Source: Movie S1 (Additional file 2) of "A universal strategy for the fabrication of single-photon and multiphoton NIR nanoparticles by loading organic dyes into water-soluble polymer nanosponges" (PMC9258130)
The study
The authors load organic dyes into nanoparticles made of the polymer PSMA, poly(styrene-alt-maleic acid), and test them as light emitters for imaging cells and living animals and for light-driven treatment of tumour cells.

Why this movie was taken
It is part of the in vivo imaging tests. PSMA nanoparticles carrying the dye 242 (72 ppm, 100 µl) were given by tail vein to an anaesthetised C57BL/6 mouse whose ear was mounted on cover glass under an inverted multiphoton microscope (40x water-immersion objective, 1080 nm excitation). Red is two-photon fluorescence, the channel used for the dye-loaded particles; green is second harmonic generation, a signal from the tissue that needs no dye. Single panel, 169 frames. The matching still figure has a 317 × 317 µm field; the movie probably has the same, but this is not stated. Frame interval, and timing relative to the injection, are not given.

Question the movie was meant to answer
Can PSMA-242 particles be detected in the ear of a living mouse after tail-vein injection, and if so, where and how do they behave over time?

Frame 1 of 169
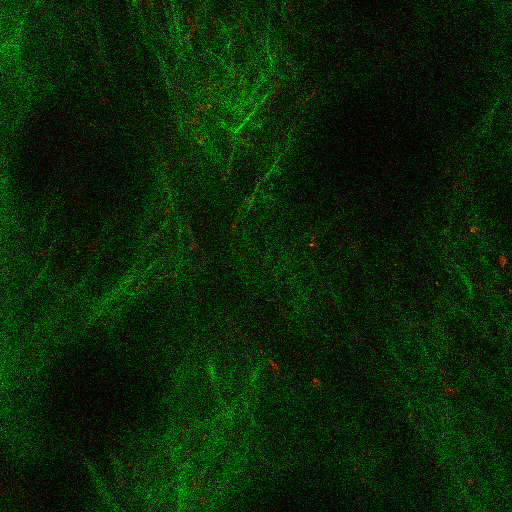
The tissue is the living dermis of a mouse ear, where fibroblast-built collagen supports a network of capillaries and small venules running between hair follicles and their sebaceous glands. Fibrillar collagen generates the second harmonic signal without dye, and here its wavy bundles wrap around several rounded, collagen-free areas, some probably close to 100 µm across if the field matches the still figure. These are most likely follicle or gland units, though fat cell clusters or large vessels could also exclude collagen.

PSMA-242 particles injected into the tail vein should reach the ear with the blood. They could then circulate freely, stick to endothelium, ride on or inside blood cells, or be taken up by perivascular macrophages. The movie tests which of these can be seen: flowing particles should shift between frames, while retained ones should stay put.

At this moment two-photon fluorescence is sparse, in cell-sized or smaller spots and short streaks, some lined up along the collagen edges as if following narrow vessels. No vessel lumen is evenly filled, so the plasma carries no obvious bright load in this plane. Whether the spots are particles or autofluorescence from cells, elastic fibres or hair-associated material cannot be decided from one frame, especially without a pre-injection image.

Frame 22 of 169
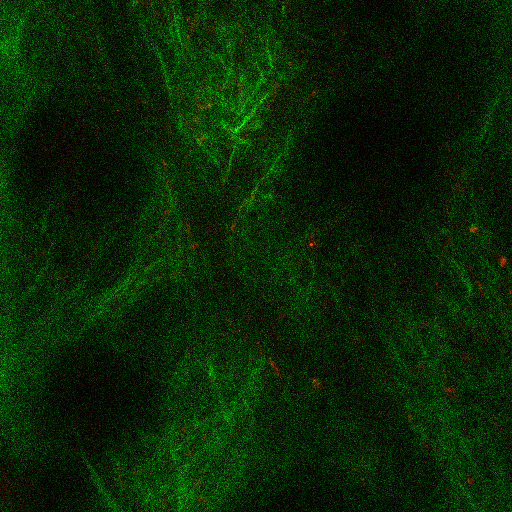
Most of the two-photon emitters are held in place in the dermis: the paired spots beside the central collagen, the short streak below them and the cell-sized spots near the far collagen bundle all keep their positions from frame 1 to 22. That rules out free flow for these sources. It fits particles stuck to endothelium or taken up by perivascular macrophages, but fixed autofluorescent cells or fibres would look the same. They neither multiply nor clearly brighten, so no build-up is visible.

Against this static set, a tiny point appears in the collagen-poor corridor between the upper fibre bundles around frame 8, and another nearby around frame 15, each absent from the other sampled moments. If the corridor holds a vessel, these may be particles or loaded blood cells passing through the plane. Two isolated points show no path or direction, so detector noise remains possible.

The collagen scaffold keeps its layout; small changes in fibre sharpness probably reflect slight tissue motion through focus.

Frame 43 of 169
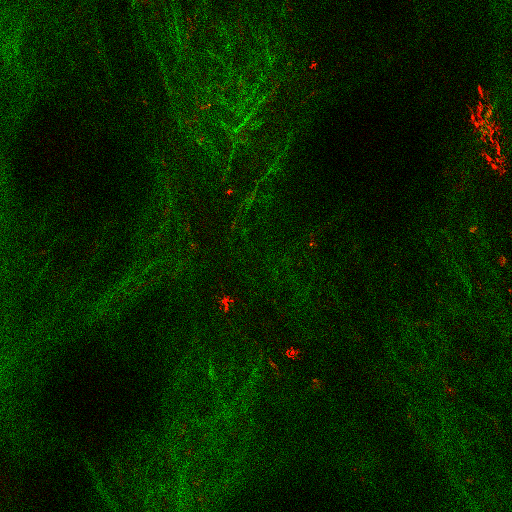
PSMA-242 is now probably reaching this part of the ear in the blood, as discrete bodies rather than an evenly loaded plasma. The first traceable one is tiny: it sits in the left arm of the collagen-poor corridor at 34 and 35, then probably runs on through 36 and 37 at about 75 µm per frame, if the field matches the still figure. A brighter cluster beside the upper collagen at 39 follows the same course, stepping about 43 to 61 µm per frame until it lies downstream at 43. These repeated, directed paths show that the corridor holds a vessel with flow.

Two other inlets appear. A small body descends the right arm from 40 to 43, and a larger one lies beside the lower left collagen-free area at 41, then probably joins the common trunk from that side by 43. Single nanoparticles would be far smaller, so these are probably aggregates or loaded blood cells.

Beyond the right-hand collagen-free area, a jagged mass roughly 65 µm long appears at 43, where a patchier one lay at 38. Whether it is flowing or lodged is unknown. The fixed spots neither brighten nor multiply and are dimmer than the arrivals, so autofluorescence now seems likelier for them than retained particles.

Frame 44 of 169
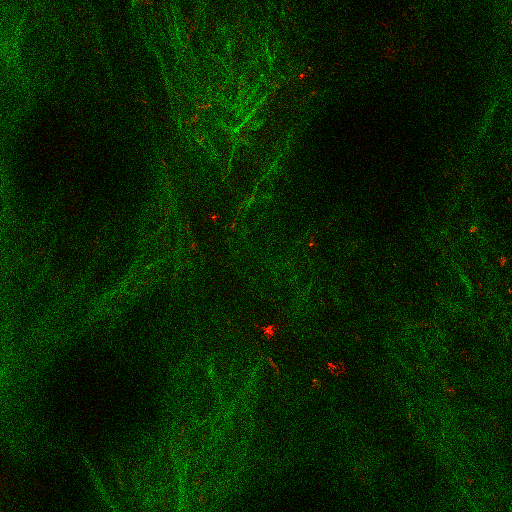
Blood flow keeps carrying labelled bodies together down the trunk in the collagen-poor corridor. If shape identifies the same objects, the compact star-shaped body and its ring-like neighbour both advance in the same direction by about 30 µm in one frame at the still figure's scale. They had arrived by different routes, the ring-like one along the left arm and the star-shaped one probably from the lower left, so their shared movement now favours passive transport over independent crawling. Two smaller bodies upstream, both on the right arm, shift about 18 and 10 µm toward the same trunk.

Without the frame interval, free flow and leukocyte rolling cannot be separated. The ring-like body, about 10 µm wide, could be a blood cell with particles on its surface or around its nucleus, but aggregates remain possible.

The large mass beyond the right-hand collagen-free area has vanished, so it was not stably lodged there; it probably flowed on or left the plane. The fixed dermal spots stay put, making whole-tissue drift unlikely.

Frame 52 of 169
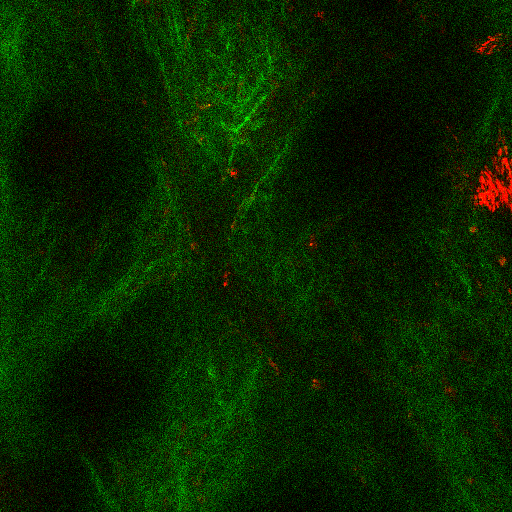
A small dermal vessel is draining its branches into the collagen-poor trunk, and the converging flow makes a venule more likely than an arteriole. One body enters along the left branch by frame 46 and reaches the trunk by 52, moving up to about 35 µm per frame once under way (still figure's scale). Another advances from frame 44 down the right branch slowly and unevenly, about 1 to 19 µm per frame. An earlier small body ran down this same branch at close to 40 µm per frame, so wall contact or changing flow explains the slow one better than a fixed narrow calibre. Downstream, what is probably the same star-shaped body covers 30 to 47 µm per frame and nears the outlet by 48.

A second, wider vessel probably runs past the right-hand collagen-free area. Masses appear there at 48, 51 and 52, all along one oblique band that also includes the positions at 38 and 43. The largest, comb-like and more than 50 µm tall at 52, exceeds a single leukocyte, so it may be an aggregate or cell cluster, though motion during scanning and defocus could enlarge it. No lumen fills evenly, and the fixed spots stay put without visible build-up.

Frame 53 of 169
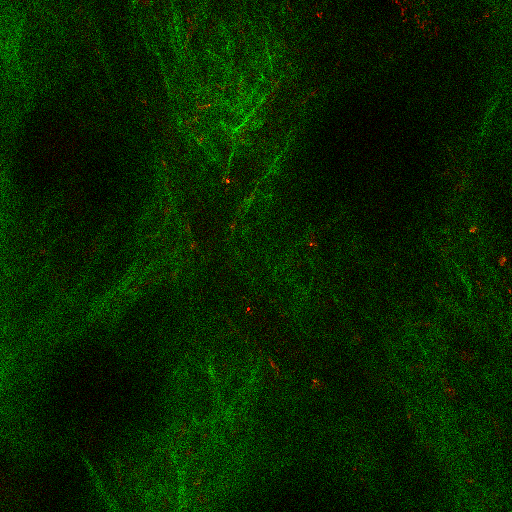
Blood flow keeps carrying small labelled bodies at different speeds in the two vessel segments. The body in the trunk moves about 23 µm downstream at the still figure's scale, following the corridor's diagonal course and appearing more compact. The body in the right branch advances only about 6 µm toward the junction. Both steps fall within their earlier range, so the converging-venule reading holds; whether the slow body is squeezing through, rolling along endothelium or sitting in slack flow remains open.

The large comb-like mass is gone after one frame, along with the smaller patch above it, so neither was stably lodged here. A fainter, broken patch now appears at the upper edge, at the upstream or downstream end of the same oblique band that held the earlier masses. Two frames give no track for it, but repeated appearances along one band support a wide vessel there, with contents moving too far between frames to follow easily.

Neighbouring fixed spots hold position, arguing against tissue movement, and they gain no obvious signal.

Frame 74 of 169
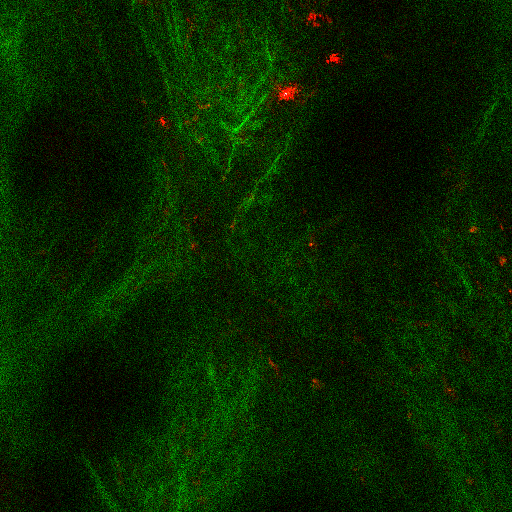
The two branches keep draining labelled bodies into the venule-like trunk, at paces that change from frame to frame. A second body descends the right branch in steps from about 4 to 32 µm between 57 and 63 (still figure's scale), while one in the left branch covers 12 to 31. The earlier slow body nearly stops at 53–54, reaches the junction by 57, then covers about 22 to 34 µm per frame in the trunk, supporting passive transport.

In the right branch, a body about 10 µm across slows at the sharp upstream bend and moves only 1 to 3 µm per frame from 69 to 72. By 73 a brighter body, about 15 µm wide, lies just ahead of it and runs on at 74, while the slower one stays near the bend, so the brighter one has probably slipped past. The lumen is therefore not blocked; wall adhesion or slack flow at the bend would fit. The brightest body could be a heavily loaded leukocyte, a cell cluster or an aggregate. A third body follows by 74, while the trunk is nearly empty at 71 and 74.

Beyond the right-hand collagen-free area, a mass at the upper edge at 54 is probably the one about 78 µm down the band at 55, a first hint of flow toward the right edge. Fixed spots show no clear build-up.

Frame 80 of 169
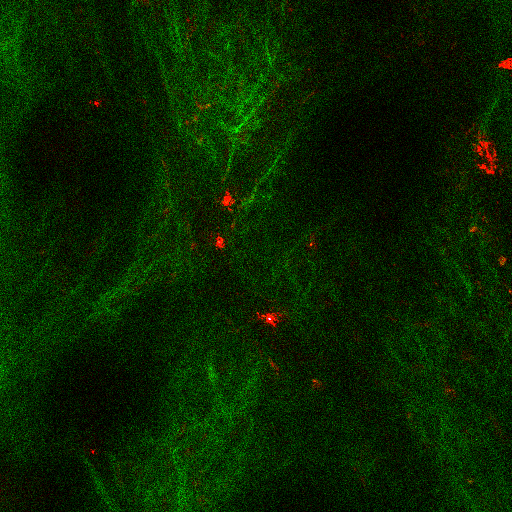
Flow in the right branch surges. The body held at the upstream bend since about 69 creeps on until 77, when a brighter follower catches up with it. They separate by 78, then each advance about 50 µm per frame to the junction by 80 (still figure's scale). Their separation argues against a firmly bound clump. The brightest body ahead also speeds up, from roughly 15 to 35–43 µm per frame, as it passes through the junction into the trunk.

An earlier long step, between 75 and 76, is shared by this body and one in the left branch, so speed changes may be common to the network. Cardiac, respiratory or upstream pressure changes could cause this, but uneven frame spacing could too.

Near the left collagen-free area, a small spot holds still from 76 to 79, then shifts about 9 µm, suggesting brief adhesion or a stalled capillary. Beyond the right-hand area, a large mass at the upper edge at 79 is probably the one about 91 µm farther along the oblique band at 80. This supports faster flow through a wide vessel toward the right edge. The fixed dermal spots show no build-up.

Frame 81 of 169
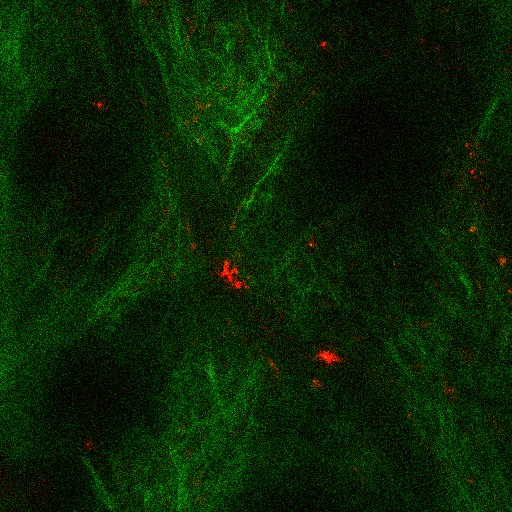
The two trailing bodies now crowd together where the branches meet, while the brightest one runs ahead down the venule-like trunk, so spacing in this blood stream changes from moment to moment. If both are still in the plane, the follower covers about 44 µm and the leader about 28 µm (still figure's scale), closing a 27 µm gap into one irregular mass roughly 20 µm long. Slower flow at the bend or merging streams could bunch them. Having separated once already, they are probably only close neighbours, though brief adhesion, or the loss of one with scan distortion of the other, remains possible.

The brightest body advances about 43 µm, keeping its fast trunk pace. Near the left collagen-free areas, two small spots creep only about 3 and 5 µm in roughly opposite directions, fitting slow capillaries better than tissue drift. The large right-hand masses give way to fragments, so they again did not lodge intact. Fixed dermal spots show no build-up.

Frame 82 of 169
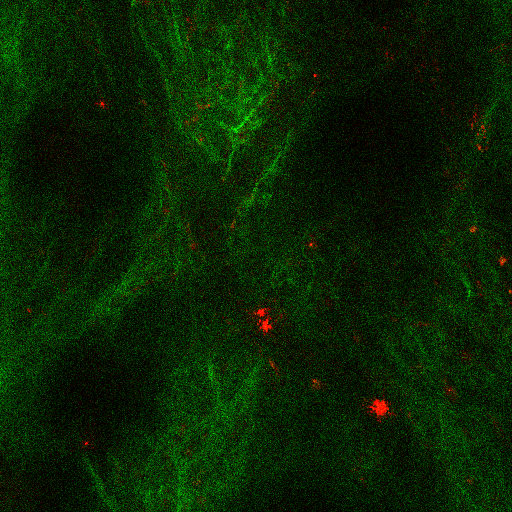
Blood in the venule-like trunk now carries the crowded pair onward together. The irregular mass at the junction resolves into two bodies about 8 µm apart, which supports close neighbours over one cell breaking up, although brief adhesion is still possible. The pair advances about 33 µm (still figure's scale), so the bend did not hold it up. Their order seems to have changed: the brighter body trailed until 80 and now appears to lie ahead. If so, it covered about 41 µm and its dimmer neighbour about 23, as expected if they pass in different parts of the lumen.

The brightest body, farther down the trunk, covers about 45 µm and pulls further ahead. Its outline changes from elongated to nearly round, about 14 µm across, as tumbling or scan distortion could produce, so one outline cannot identify a cell type.

A small spot on the right branch's upstream path shifts about 20 µm toward the junction, probably another arrival. Near the left collagen-free areas, the two small spots move only about 1.5 µm, so their earlier creep is weak evidence for capillary flow. Fixed dermal spots show no build-up.

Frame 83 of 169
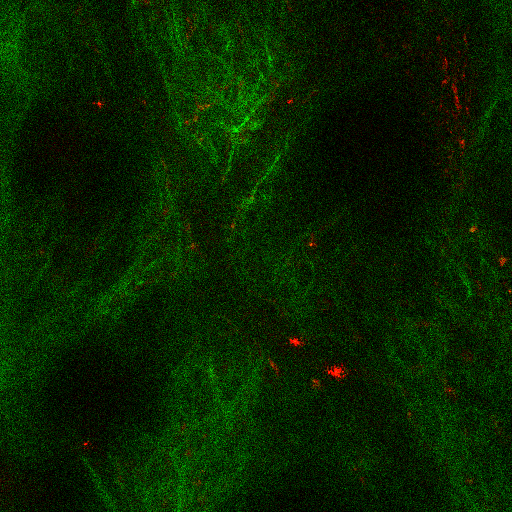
Blood flow in the venule-like trunk pulls the crowded pair apart, so brief adhesion between them now looks unlikely. The brighter body, which had trailed in the right branch, leads and advances about 53 µm, while the dimmer one covers about 28 µm (still figure's scale), widening their gap from 8 to 32 µm. The overtaking fits different positions across the lumen: in venules, beads near the wall move more slowly than those nearer the centre [PMC4059650].

The brightest of the earlier bodies is gone from the trunk. Its last pace should have left it inside the field, so it probably dipped out of the plane or sped up. The leading body of the pair passes about 15 µm from a fixed spot that does not move, placing that emitter outside the main stream or firmly at its edge.

The new arrival in the right branch moves another 22 µm toward the junction, confirming its direction. Beyond the right-hand collagen-free area, fragments form a broken band about 90 µm long, lying along the course that masses took at 79–80, which fits material spread along the wide vessel there.

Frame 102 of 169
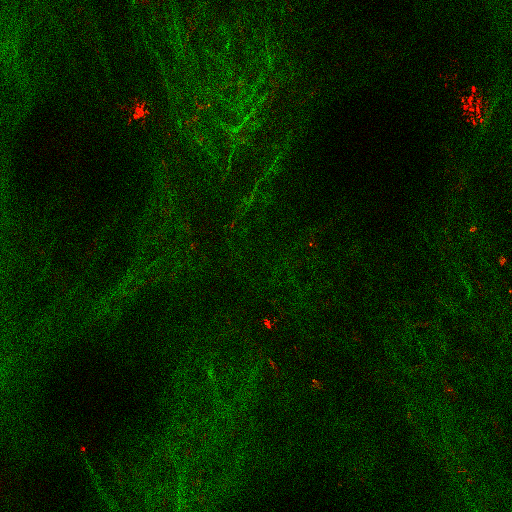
Blood keeps delivering labelled bodies through the branches of the venule-like vessel, and the left branch now carries its largest load. A body about 15 µm wide (still figure's scale) enters upstream by 99 and moves about 40, 17 and then only 3 µm per frame to 102. It slows at the bend where a smaller body had just paused: the upper left spot drifts about 20 µm to this bend by 86, holds until 89, then leaves along the left branch and is in the trunk by 93. That spot was therefore a blood-borne body held for about ten frames, and the shared site suggests a narrowing, adhesive wall or slack flow at the bend. The new body fits a loaded leukocyte, cell cluster or aggregate.

The lower left spot, present since 80, stays within about 7 µm on the path that fed the trunk from that side at 41–43, suggesting a body tethered to endothelium or stalled in a small tributary.

Beyond the right-hand collagen-free area, masses cross the oblique band in sequence at 91–93 and 95–97, about 60 to 70 µm per frame toward the right edge. This shows flow through a wide vessel rather than lodging. The older fixed spots show no build-up.

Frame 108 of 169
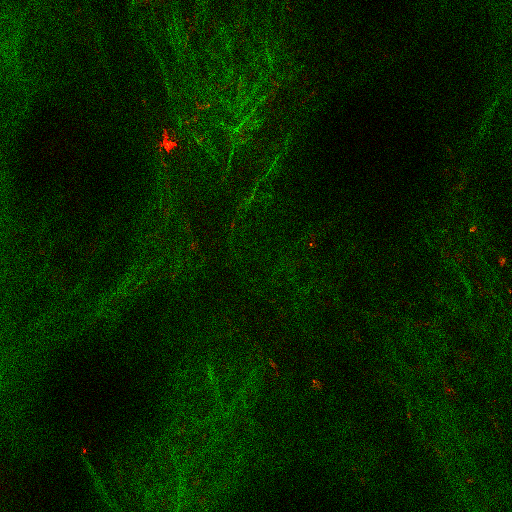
Blood flow continues in the venule-like trunk while the largest labelled body in the left branch almost stops. This body creeps only 6–7 µm in total from 102 through 107 (still figure's scale), then jumps about 20 µm toward the junction by 108. Meanwhile a trunk body covers roughly 44, 31 and 56 µm in successive frames through 105 and is gone by 106, probably carried out of the field. The pause is therefore local, not a network-wide slowdown or uneven frame spacing.

The stall lies within about 10 µm of where a smaller body held from 86 to 89, at the bend of the left branch, so a property of this site is likelier than chance. A leukocyte briefly tethered to endothelium, or a large body squeezing through a narrow stretch, could stall and release this way. With no second body moving through that branch, a local drop in flow remains possible.

Beyond the right-hand collagen-free area, the mass is gone by 103 and only dim ones cross the band at 105 and 107, again favouring passage over lodging. The lower left spot stays held, and fixed dermal emitters show no build-up.

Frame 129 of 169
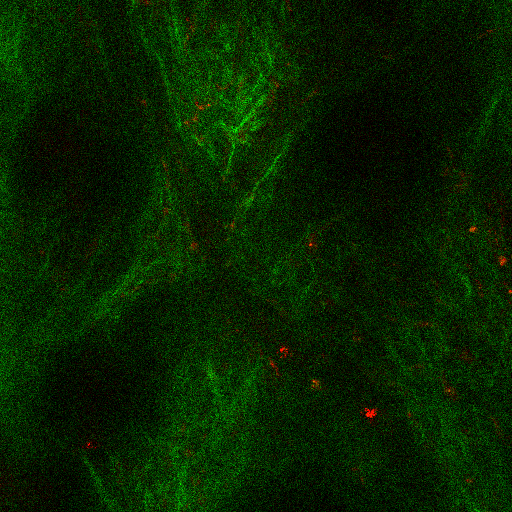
Blood flow has freed the body that stalled in the left branch. It runs through the junction at 109 and 110 into the trunk by 111, in steps of about 48, 58 and 40 µm (still figure's scale), and is still there, near the outlet, at 113. The stall was therefore brief tethering, squeezing or slack flow, not firm arrest or lasting blockage.

A second large body enters the right branch at 110 and reaches the trunk by 114–115. Its steps rise from about 27 to 65 µm between 112 and 115, while the first body also speeds up, so the network probably surges. Smaller bodies follow. Another descends the left branch from 123, meets a smaller one below the junction at 127, and two are separate again at 128 and 129. The trailing one then moves only about 8 µm while the leading one covers 36, showing fast and slow lanes in one lumen.

Masses keep crossing the wide vessel beyond the right-hand collagen-free area, with dense ones at 111, 124 and 126, and none lodges. The lower left spot wobbles within about 5 µm, consistent with tethering, and the fixed dermal spots show no build-up.

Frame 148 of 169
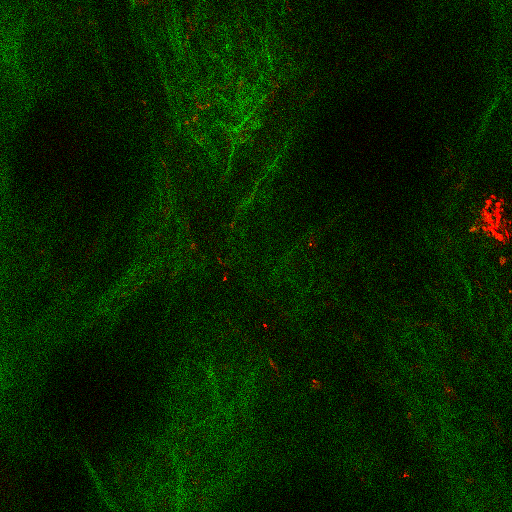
Blood flow releases the long-tethered lower left body into the venule-like trunk, revealing a third, slender tributary. After holding its place from about 81 to 130, this body moves about 21 µm by 131, then 33 and 32 µm per frame (still figure's scale), meets the trunk below the junction by 135 and runs on toward the outlet by 139. A second body follows the same route from 139 and reaches the trunk by 143. A hold of some fifty frames followed by free transport suggests reversible tethering or a stalled small vessel, not a fixed tissue emitter or a focus change.

The other branches keep draining. A large body, about 16 µm wide, enters the right branch at 134, runs through the junction at 138, and averages about 25 µm per frame from 139 to 142. By 145 small bodies occupy both branches, and by 148 two lie in the trunk and one near its outlet.

Beyond the right-hand collagen-free area, dense masses appear at 135, 141 and 144. One at the upper edge at 147 is probably the 40 µm tall mass about 124 µm farther along at 148. These exceed a single leukocyte, so aggregates or cell clusters are likelier, though defocus and scan motion can enlarge them. Neighbouring fixed spots neither move nor clearly brighten.

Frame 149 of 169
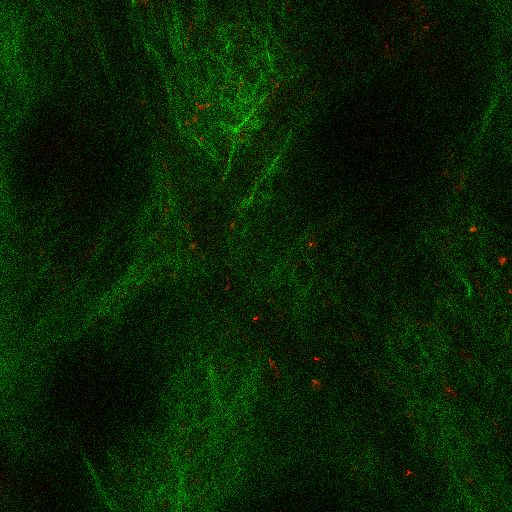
Blood flow has swept the dense right-edge mass out of view in one frame, so it did not lodge, as expected from the fast passage of earlier masses through this wide vessel. The small spots close to where it was are fixed emitters already present in frame 1, not particles it left behind. A faint scattered patch now lies near the upper edge on the upstream part of the same band, so it is more probably a new arrival than the same material.

The venule-like trunk keeps draining. If order holds, its two small bodies advance about 31 and 38 µm (still figure's scale). Near the outlet, however, a body shifts only about 2–3 µm. Since the others keep moving, a network-wide slowdown is unlikely between these two frames. Brief wall adhesion, or a position in a slower side vessel, would fit, though replacement by another body cannot be excluded from two frames.

Fixed dermal spots beside the trunk hold their places without clear brightening.

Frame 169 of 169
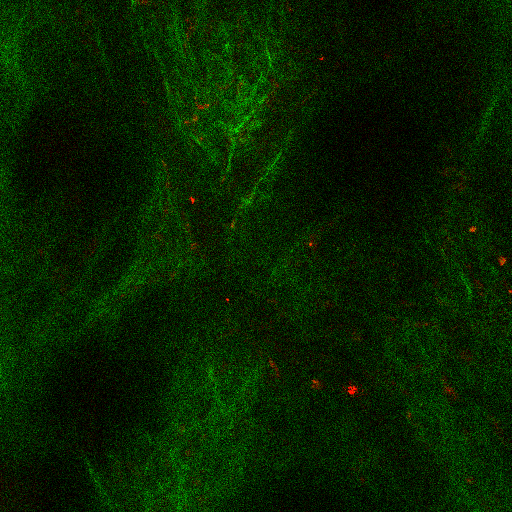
Blood flow still delivers labelled bodies at the end of the movie, but more sparsely: bright moving bodies after 150 are less than half as frequent as before. Flow also hesitates once more. Two trunk bodies shift only about 2–5 µm between 149 and 150, then lie together about 60 µm downstream of the rear one's place at 151. The outlet body is gone by 152, so it did not lodge, and the trunk stays nearly empty through 159, apart from a small body at 154–155.

A body about 8 µm wide enters the left branch at 160, reaches the junction by 164 and is well down the trunk at 169. It averages about 20 µm per frame from 162 to 166, then 30 (still figure's scale), matching earlier acceleration into the trunk. Its size suits a particle-loaded leukocyte, though an aggregate remains possible. A smaller body holds from 166 to 169 at the right-branch bend, close to where another was held around 69–77.

Masses still cross the wide right-hand vessel, as at 163 and 165, without lodging. Fixed dermal spots have not built up together. Overall, the movie supports intermittent transport with pauses at particular sites over visible tissue accumulation, but without a pre-injection image, neither the carrier nor the particle origin of the signal is proven.

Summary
The ear dermis here is a collagen scaffold wrapped around rounded collagen-free areas, probably follicles or glands. The accumulated tracks show two small branches and a slender third tributary, from the lower left, converging on a trunk in a collagen-poor corridor, which suggests a venule. A wider vessel, about 40 µm across at the still figure's scale, runs past the right-hand collagen-free area. Times are frame numbers, because the interval is unknown.

Through frame 33 the tissue shows mainly fixed, dim emitters, with a few isolated points on the vessel paths, as at 8 and 15. A small body travels the left branch at 34–37, bright bodies follow from 38–43, and blood carries them until 169, more sparsely after 150. They often cover 25–55 µm per frame in the trunk, and large masses about 60–125 µm in the wide vessel (91–93, 147–148). A brighter body overtakes a dimmer one at 81–83. Bodies pause at a right-branch bend (69–77), a left-branch bend (86–89, 102–107) and in the third tributary (about 81–130), and each of these is then carried on. The scaffold and fixed emitters stay in place; single emitters brighten or dim modestly without a common trend.

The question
Partly. Bright two-photon bodies are detectable in the living ear and behave as blood-borne material: frames 39–48, 109–113 and 131–139 show continuous directed transport, and 160–169 show it continuing. Most pauses are brief, one lasts about fifty frames, and lasting retention or tissue accumulation is not evident. The signal travels as discrete bodies, many about 5–10 µm at half maximum and up to 16 µm with their dim margins. Between passages the lumens return close to their starting level, so no plasma glow is measurable, although dilute particles could be too dim to see. The near absence of bright bodies before 34 is compatible with particle arrival, but injection timing is unknown, and the companion movie shows another dye in the same polymer, not an uninjected control. The movie therefore does not prove that the bodies contain PSMA-242, or show whether cells carry it.

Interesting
1. The signal is packaged in cell-sized bodies, with far larger masses in the wide vessel. Leukocyte uptake, binding to blood cells or aggregation in plasma could explain this; defocus and scan motion may exaggerate size, since one trunk body also appears to swell near the outlet (115–116). I am confident of the packaging, but not the carrier. Leukocyte and platelet labels, a plasma dye, faster scanning and blood sampling would separate these.

2. Bodies stall repeatedly at the same places: two at the left-branch bend (86–89, 102–107), two at the right-branch bend (69–77, 166–169), and one in the third tributary until 130. Trunk flow continues during the 102–107 stall, and another body probably slips past the one at the right bend. Endothelial tethering, squeezing or slack flow at bends could do this. The local pauses are fairly certain, the mechanism is not. Plasma and endothelial labels, with selectin blockade, would test adhesion; red-cell line scans would measure flow.

3. Fixed emitters persist from 1 to 169 and the brighter ones show some signal in the second harmonic channel too, whereas moving bodies show almost none. This hints at broad autofluorescence, though overlapping collagen could mimic it. My confidence is moderate; pre-injection imaging, emission spectra and macrophage labelling would test it.

